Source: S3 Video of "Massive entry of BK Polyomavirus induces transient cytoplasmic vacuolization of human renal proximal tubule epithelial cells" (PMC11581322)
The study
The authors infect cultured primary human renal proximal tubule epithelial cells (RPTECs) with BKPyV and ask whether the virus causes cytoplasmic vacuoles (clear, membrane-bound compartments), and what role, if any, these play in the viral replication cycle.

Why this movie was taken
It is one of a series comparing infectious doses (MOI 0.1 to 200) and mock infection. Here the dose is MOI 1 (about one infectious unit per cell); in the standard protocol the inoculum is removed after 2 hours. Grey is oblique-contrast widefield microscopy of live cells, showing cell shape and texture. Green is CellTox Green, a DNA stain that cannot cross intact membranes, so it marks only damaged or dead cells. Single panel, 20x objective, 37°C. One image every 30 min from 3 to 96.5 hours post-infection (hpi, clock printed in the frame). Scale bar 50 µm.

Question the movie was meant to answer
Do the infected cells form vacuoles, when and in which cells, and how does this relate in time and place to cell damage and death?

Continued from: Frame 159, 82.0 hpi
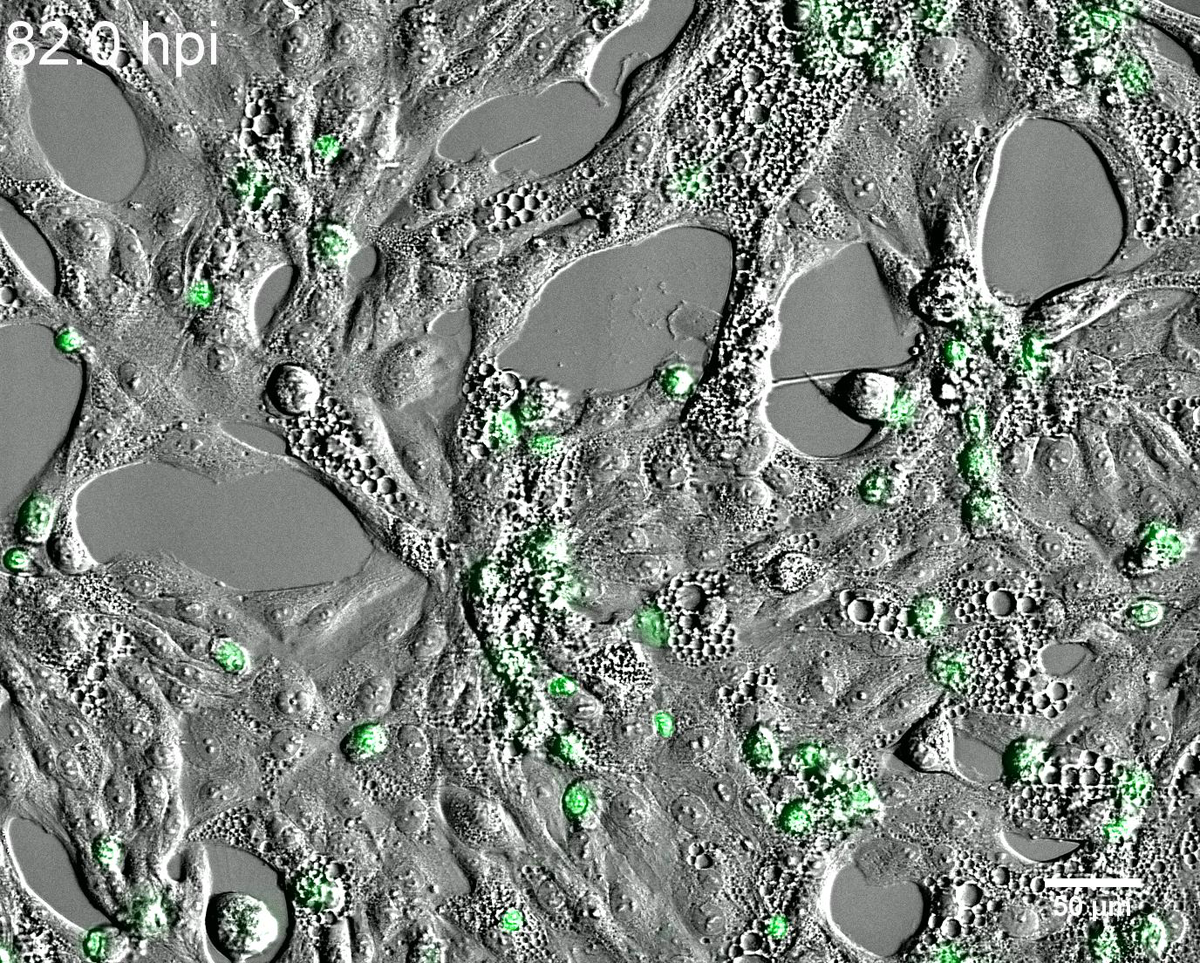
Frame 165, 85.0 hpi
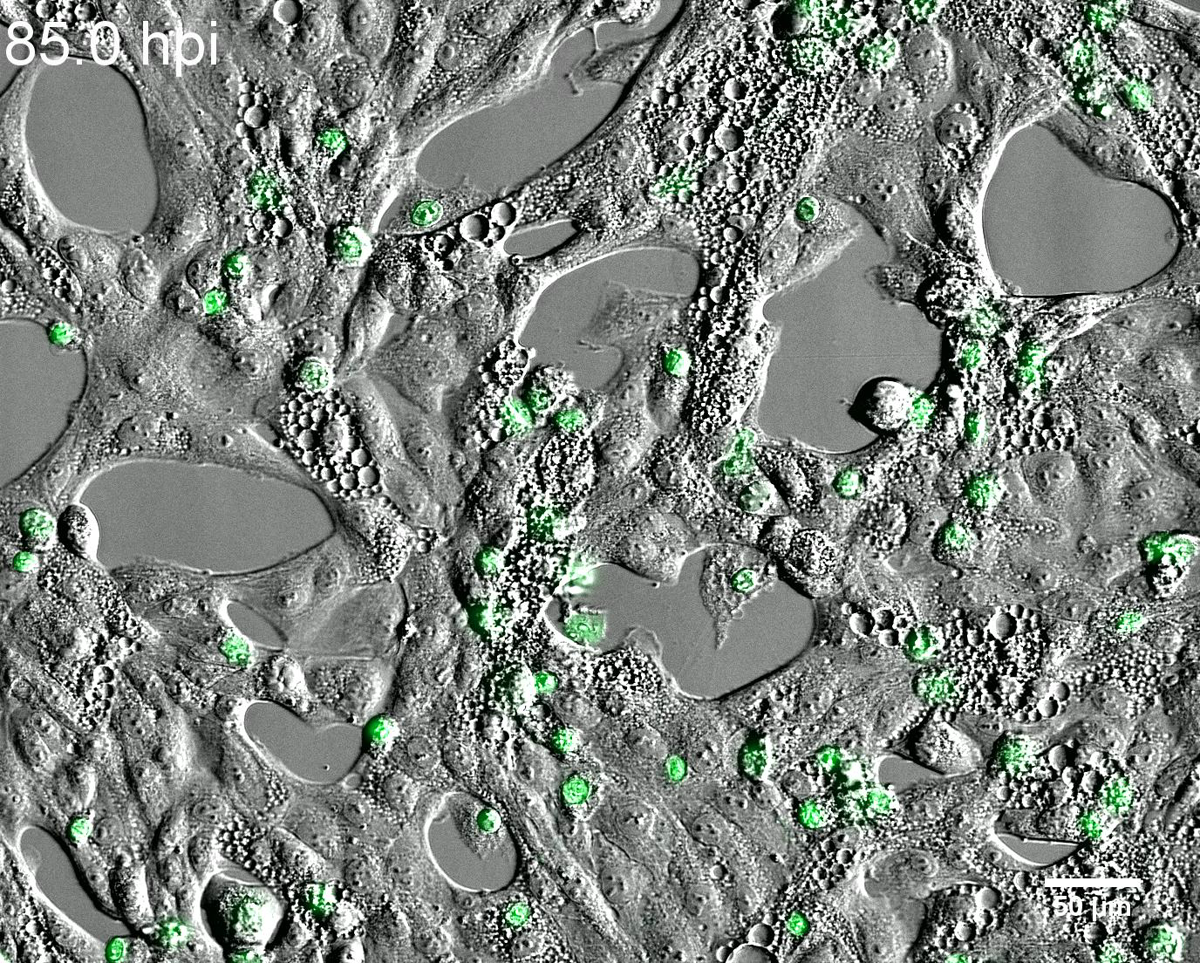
Membrane failure is picking up again, and the weakened sheet tears where cells die. About ten bodies become newly CellTox Green-positive. The smooth rounded cell left of centre stains by 84 hpi after hours of rounding, while the vacuole-filled neighbour beneath it stays spread and unstained. Foam in the column beside the upper gap stains at its base by 82.5 hpi, so a vacuolated cell may have ruptured there.

At the centre, a slit seen at 84 hpi becomes a wide hole in 30 min and a stained nucleus appears in a flat remnant within it. Rupture and recoil probably reinforce each other, though their order is unresolved. A cell with large vacuoles there is no longer recognizable; it may have retracted or died.

The cell below the upper gap replaces many small vacuoles with fewer, larger ones, up to about 12–14 µm, supporting fusion. A neighbouring body stains only by 83 hpi, after vacuolation began, so nearby rupture did not start it. Survivors still spread into the adjacent central gap.

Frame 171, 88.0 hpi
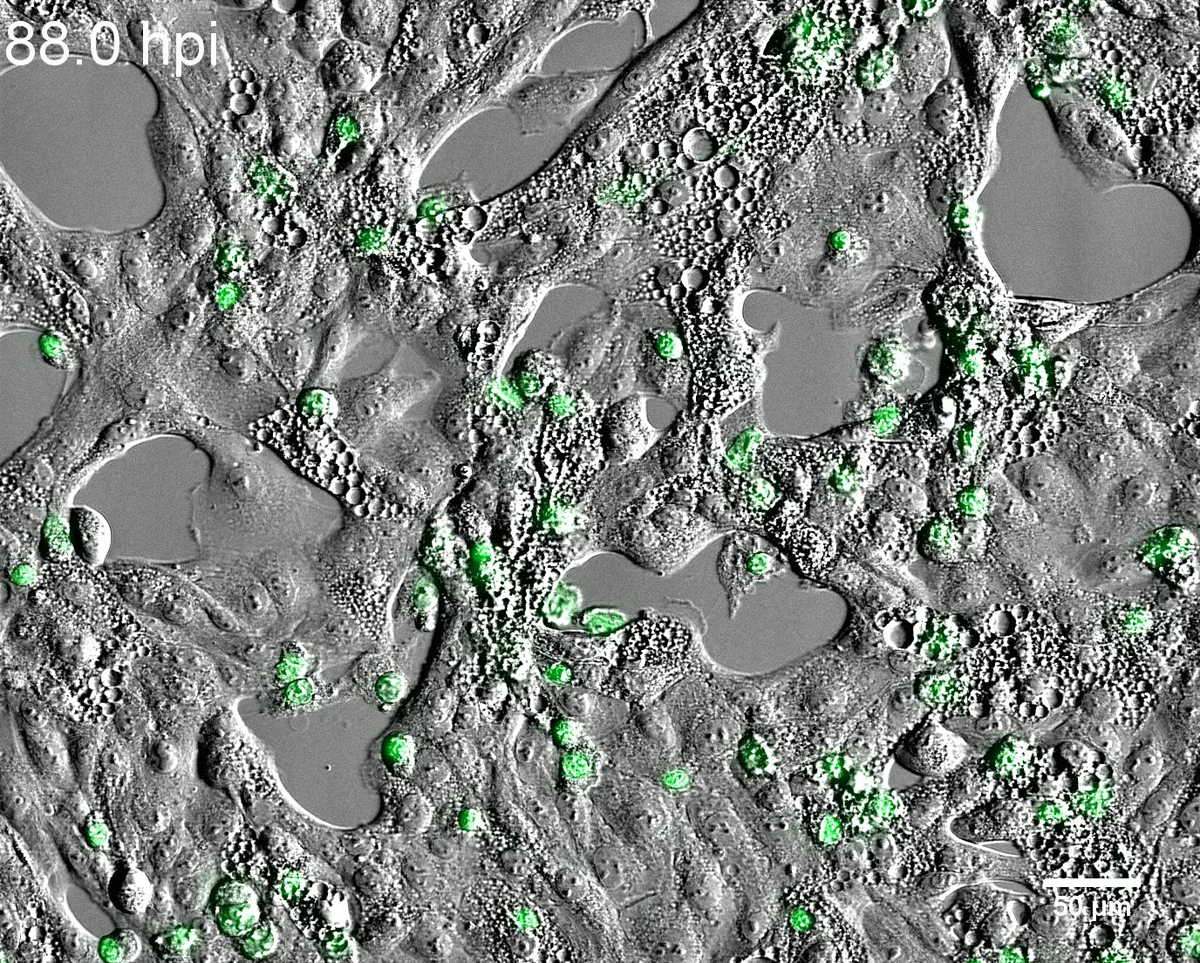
Membrane failure continues at the recent pace, while surviving cells carry their vacuoles and reseal much of the torn sheet. At least five bodies newly take up CellTox Green. Two stain beside the lower-left gap by 85.5 hpi, as the sheet there rearranges and the gap enlarges. A cell without large vacuoles, flanking the central foam, stains by 86.5 hpi, a body beside it stains at about the same time, and a slit opens there. The long-rounded cell in the right-of-centre gap puts out big clear blebs by 87.5 hpi and is stained 30 min later, consistent with apoptosis and secondary rupture.

Left of centre, the vacuole-filled cell surrounds a pale, unstained area, probably its nucleus, then is drawn into a narrow strand without staining. Heavy vacuolation thus remains compatible with an intact membrane for many hours. Single vacuoles in and below the upper fan reach about 13 µm, so the very largest are not growing much even though fusion probably continues. Broad lamellae fill much of the adjacent left gap, and a smaller lower gap closes, so many survivors remain motile.

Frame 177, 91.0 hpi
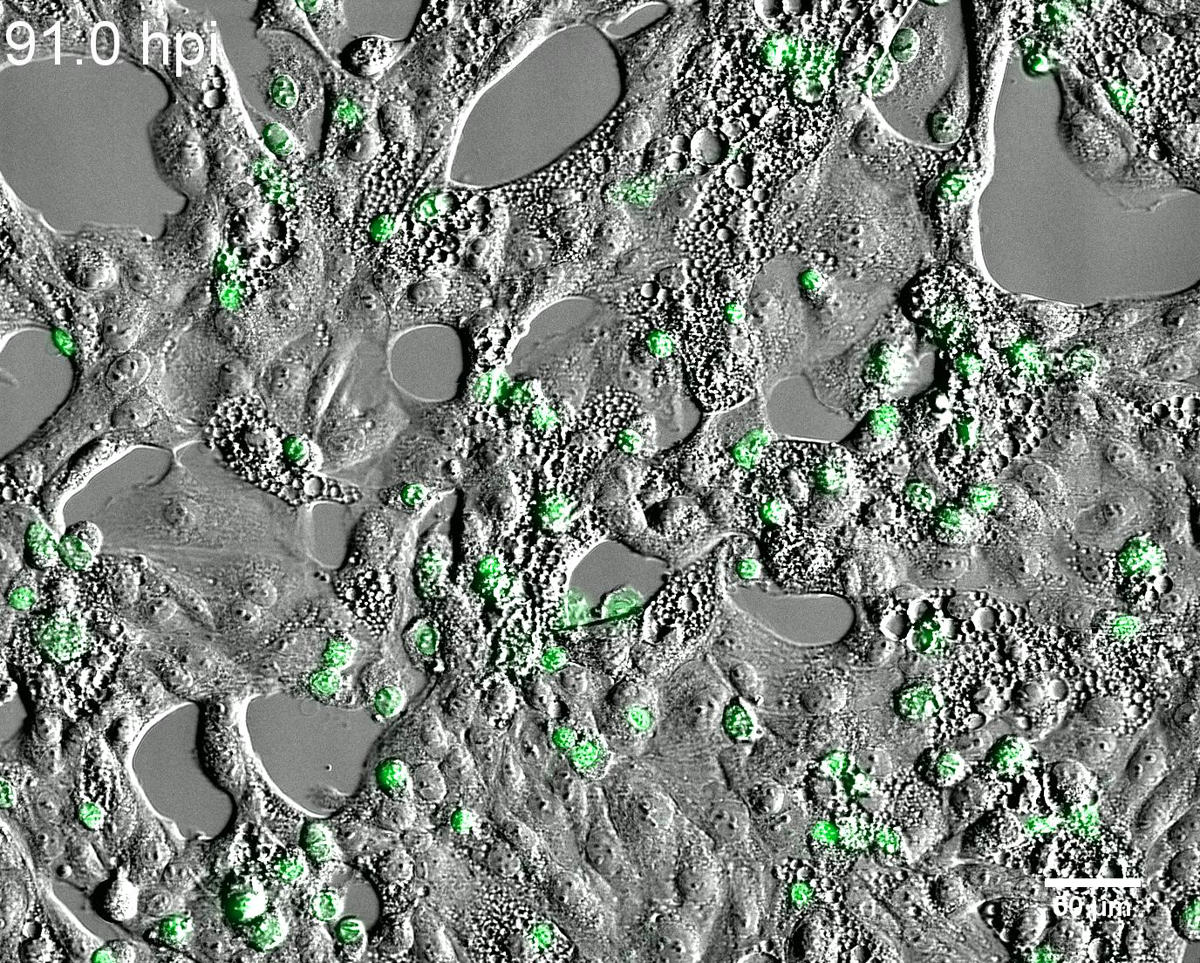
Membrane failure continues, with at least eight bodies newly CellTox Green-positive, and a second clear case shows that a heavily vacuolated cell can die. At lower left, a still-spread foamy cell acquires a stained nucleus by 89 hpi, nearly 30 µm across and far larger than most stained nuclei here; nuclear enlargement is known in BKPyV infection (PMC10491296). Its foam persists around the nucleus to 91 hpi, so these vacuoles outlast plasma-membrane integrity, unlike terminal blebs and unlike the foam lost in the lower patch at 62.5 hpi. Left of centre, the other vacuole-filled cell respreads and curls around an older stained body without obvious staining of its own. This contact favours uptake of debris or locally released virus, but engulfment is not resolved.

A vesicular cell right of the broad lamella develops coarser vacuoles as it pulls away, which could reflect fusion or crowding by contraction. At upper left, the sheet opens and a flat cell's nucleus stains within the same half hour, again coupling tension and rupture. The lens-shaped cell at the left gap stains by 90.5 hpi. Survivors partly fill the right-of-centre hole and split the central gap, while a new tear enlarges at lower left without staining of the granular cell bordering it.

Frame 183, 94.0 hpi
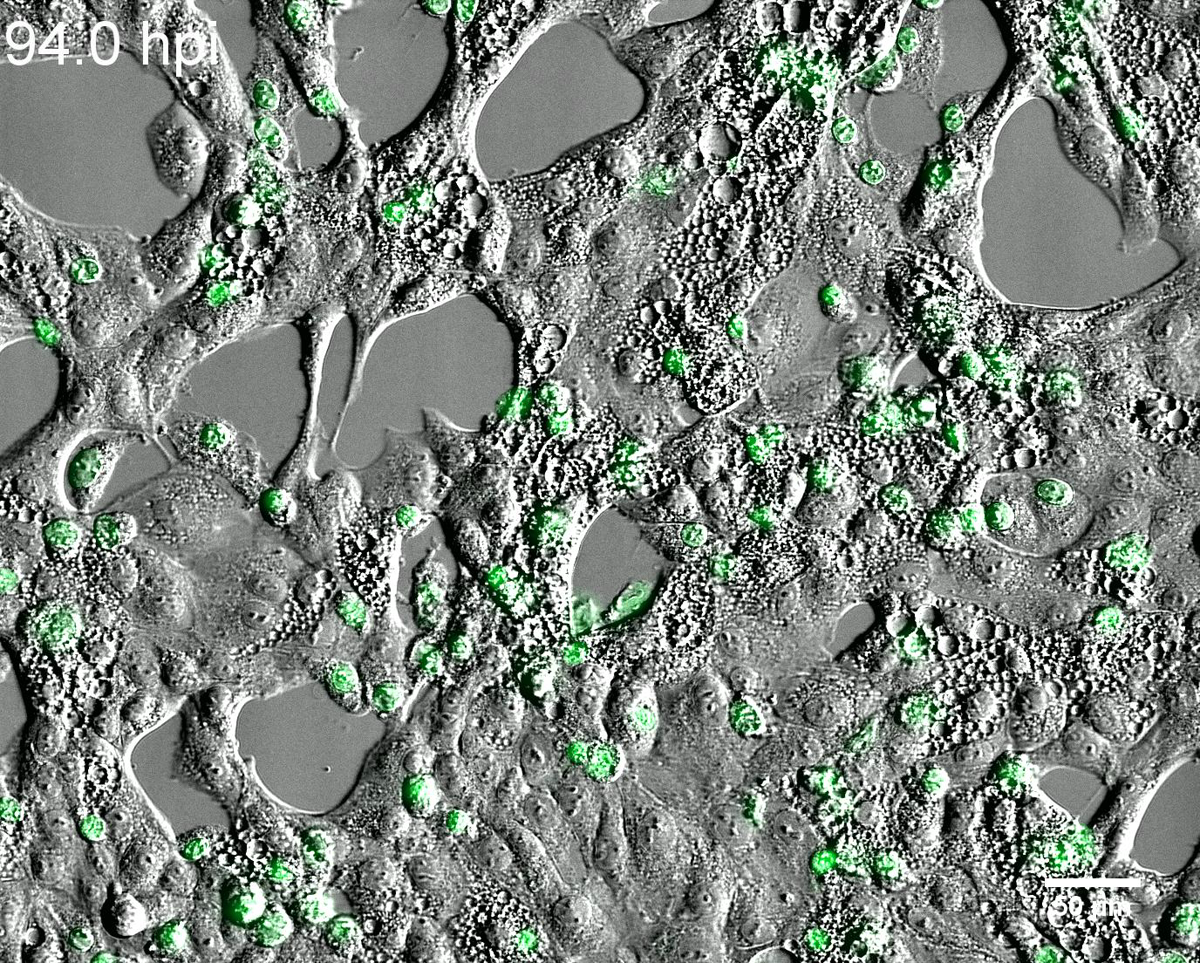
The vacuolated survivor left of centre has probably reached its end. It still encloses distinct vacuoles at 92 hpi, but by 92.5 hpi its foam has vanished, a newly CellTox Green-positive nucleus appears there and a hole opens. Rupture may have released the vacuole contents, or most of the cell body may have detached. Having tolerated heavy vacuolation for half a day, it suggests vacuoles delay or merely precede death rather than trigger it promptly; its foam was lost with membrane failure, as in the lower patch at 62.5 hpi and unlike the lower-left cell.

The surrounding sheet then recoils: the neighbouring spread cells narrow to an unstained tether between two enlarging gaps by 94 hpi, so survivors contract or are pulled without rupturing. At least six other bodies newly stain, including one in a flat remnant right of centre. Meanwhile survivors close two central gaps and shrink another.

Foam coarsens at upper left, and the largest upper-fan vacuole reaches about 14 µm, consistent with slow endolysosome swelling and fusion.

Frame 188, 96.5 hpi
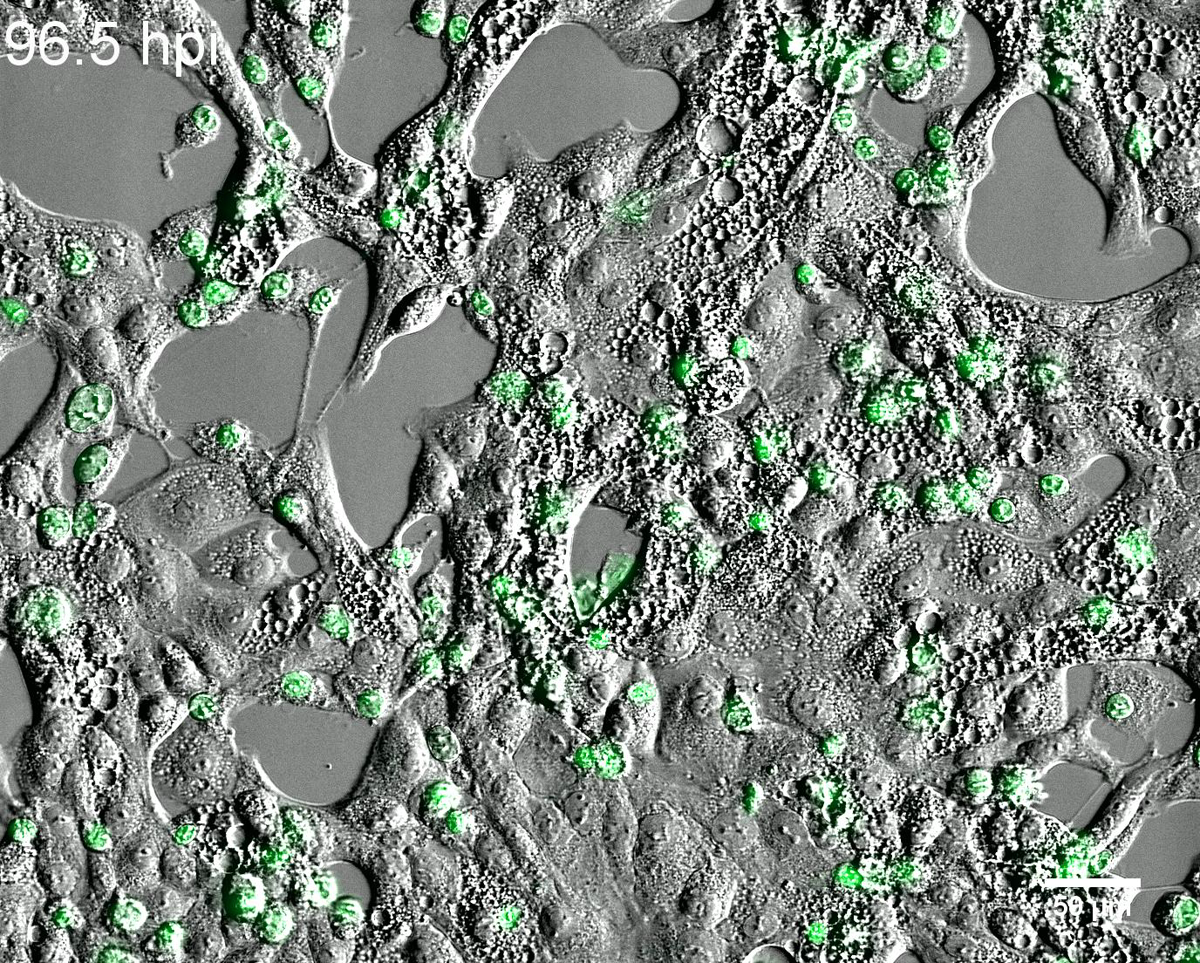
Membrane failure and sheet tearing continue to the end, with at least seven cells newly CellTox Green-positive, and one event shows their order. At lower right, a flat cell's nucleus stains by 94.5 hpi while the sheet looks intact, and a wide hole opens around it by 95 hpi, so rupture probably released local tension. At upper left the order reverses: a granular cell pulls off the gap edge by 95 hpi, then collapses and stains by 95.5 hpi. In the same half hour, two nuclei stain atop the unstained tether as the sheet opens above them. A very large nucleus, about 25 µm, stains at the left gap by 96.5 hpi; nuclear enlargement is known in late polyomavirus infection.

Survivors still close small gaps. Vacuoles persist in many unstained cells, including the strand left of centre, and the largest in the upper fan is still widening, to about 15 µm. Vacuolation is therefore late, patchy, mostly beside earlier deaths and not promptly lethal; its cargo remains unidentified.

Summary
BKPyV enters proximal tubule cells through endocytosis, replicates in the nucleus and, in other work, releases progeny from about 48–58 hpi (PMC10491296). Here the cells first multiply, migrate and approach confluence by 39 hpi, with only scattered granular or vesicle-rich cells. Membrane failure begins at 42 hpi, in a flat cell without large vacuoles, reaches about nine cells by 51 hpi and continues unsynchronized; stained bodies number roughly one hundred at the end. Clear vacuoles first swell in a cell at the upper edge (49–51 hpi), beside one that stained at 48.5 hpi, and foam then gathers around another stained body at 52–53 hpi. It forms patches (60 hpi), fans through flat living cells (70 hpi) and covers much of the sheet (85–96.5 hpi). Single vacuoles reach about 12 µm already at 54.5 hpi and about 15 µm late, so spread changes more than maximum size. The likeliest mechanism is that ruptured cells release virus, neighbours meet a large local dose and their endolysosomes swell and fuse. In SV40, released progeny binding a surface ganglioside triggers vacuoles that contain no detectable capsid protein (PMC4807364), so the cargo here stays open. Survivors keep migrating and closing holes, but the sheet increasingly tears as cells die or contract.

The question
The movie answers much of it. Vacuoles form in this infected culture: rare candidates at 39 hpi, clear ones from 49–51 hpi, conspicuous from 52–56.5 hpi, widespread by 85 hpi. Most form in flat, unstained cells beside earlier deaths (51, 56.5, 70 hpi), although one cell below the upper gap vacuolated before its neighbour stained (82–83 hpi). Many dying cells lacked large vacuoles (42, 66.5, 75.5 hpi), so vacuolation is not required for death. Some foamy cells stayed unstained for hours, but others died (62.5, 89, 92.5 hpi), so a delayed contribution remains possible.

The companion movies support a viral cause. Mock-infected cells show no comparable foam and only four to eight stained bodies late in the series. At MOI 200 many cells are already vacuolated by 7 hpi, before progeny can exist, and most look smooth again by 39 hpi; a large dose of incoming virus may therefore be enough. At MOI 0.1 stained bodies stay below ten until about 79 hpi. Where neutralizing antibody was added at MOI 0.1, patches seen without antibody at 82 hpi are not obvious, though this is one pair of fields. Without viral markers, this movie cannot show which cells are infected or define the vacuoles' role in replication.

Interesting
1. Smooth cells lie directly against foamy ones, even at 85 and 96.5 hpi. They may differ in receptor gangliosides, endocytosis or infection stage; in monkey cells, BKPyV pseudovirus induced vacuoles only after a capsid change let it bind the ganglioside GM1 (PMC4807364). The contrast is clear, its cause here a guess. Staining gangliosides, large T antigen and VP1 after imaging would test this.

2. Vacuoles had different fates at death: foam persisted around a stained nucleus from 89 to 91 hpi, but vanished as other cells stained by 62.5 and 92.5 hpi. Trapped virus might therefore be retained or released. Confidence is low, with three cells and possible detachment. Labelled virions plus a LAMP1 reporter would show whether vacuole membranes and cargo survive.

3. Tearing and death are coupled in both directions: staining preceded a tear at 94.5–95 hpi, whereas retraction preceded staining at 95–95.5 hpi. One tear opened at 81–81.5 hpi with no stained cell at its edge. Contractile tension may spread damage. The association is fairly secure, causality uncertain. Faster imaging, low-dose myosin inhibition and laser ablation in mock-infected sheets could separate cause from consequence.

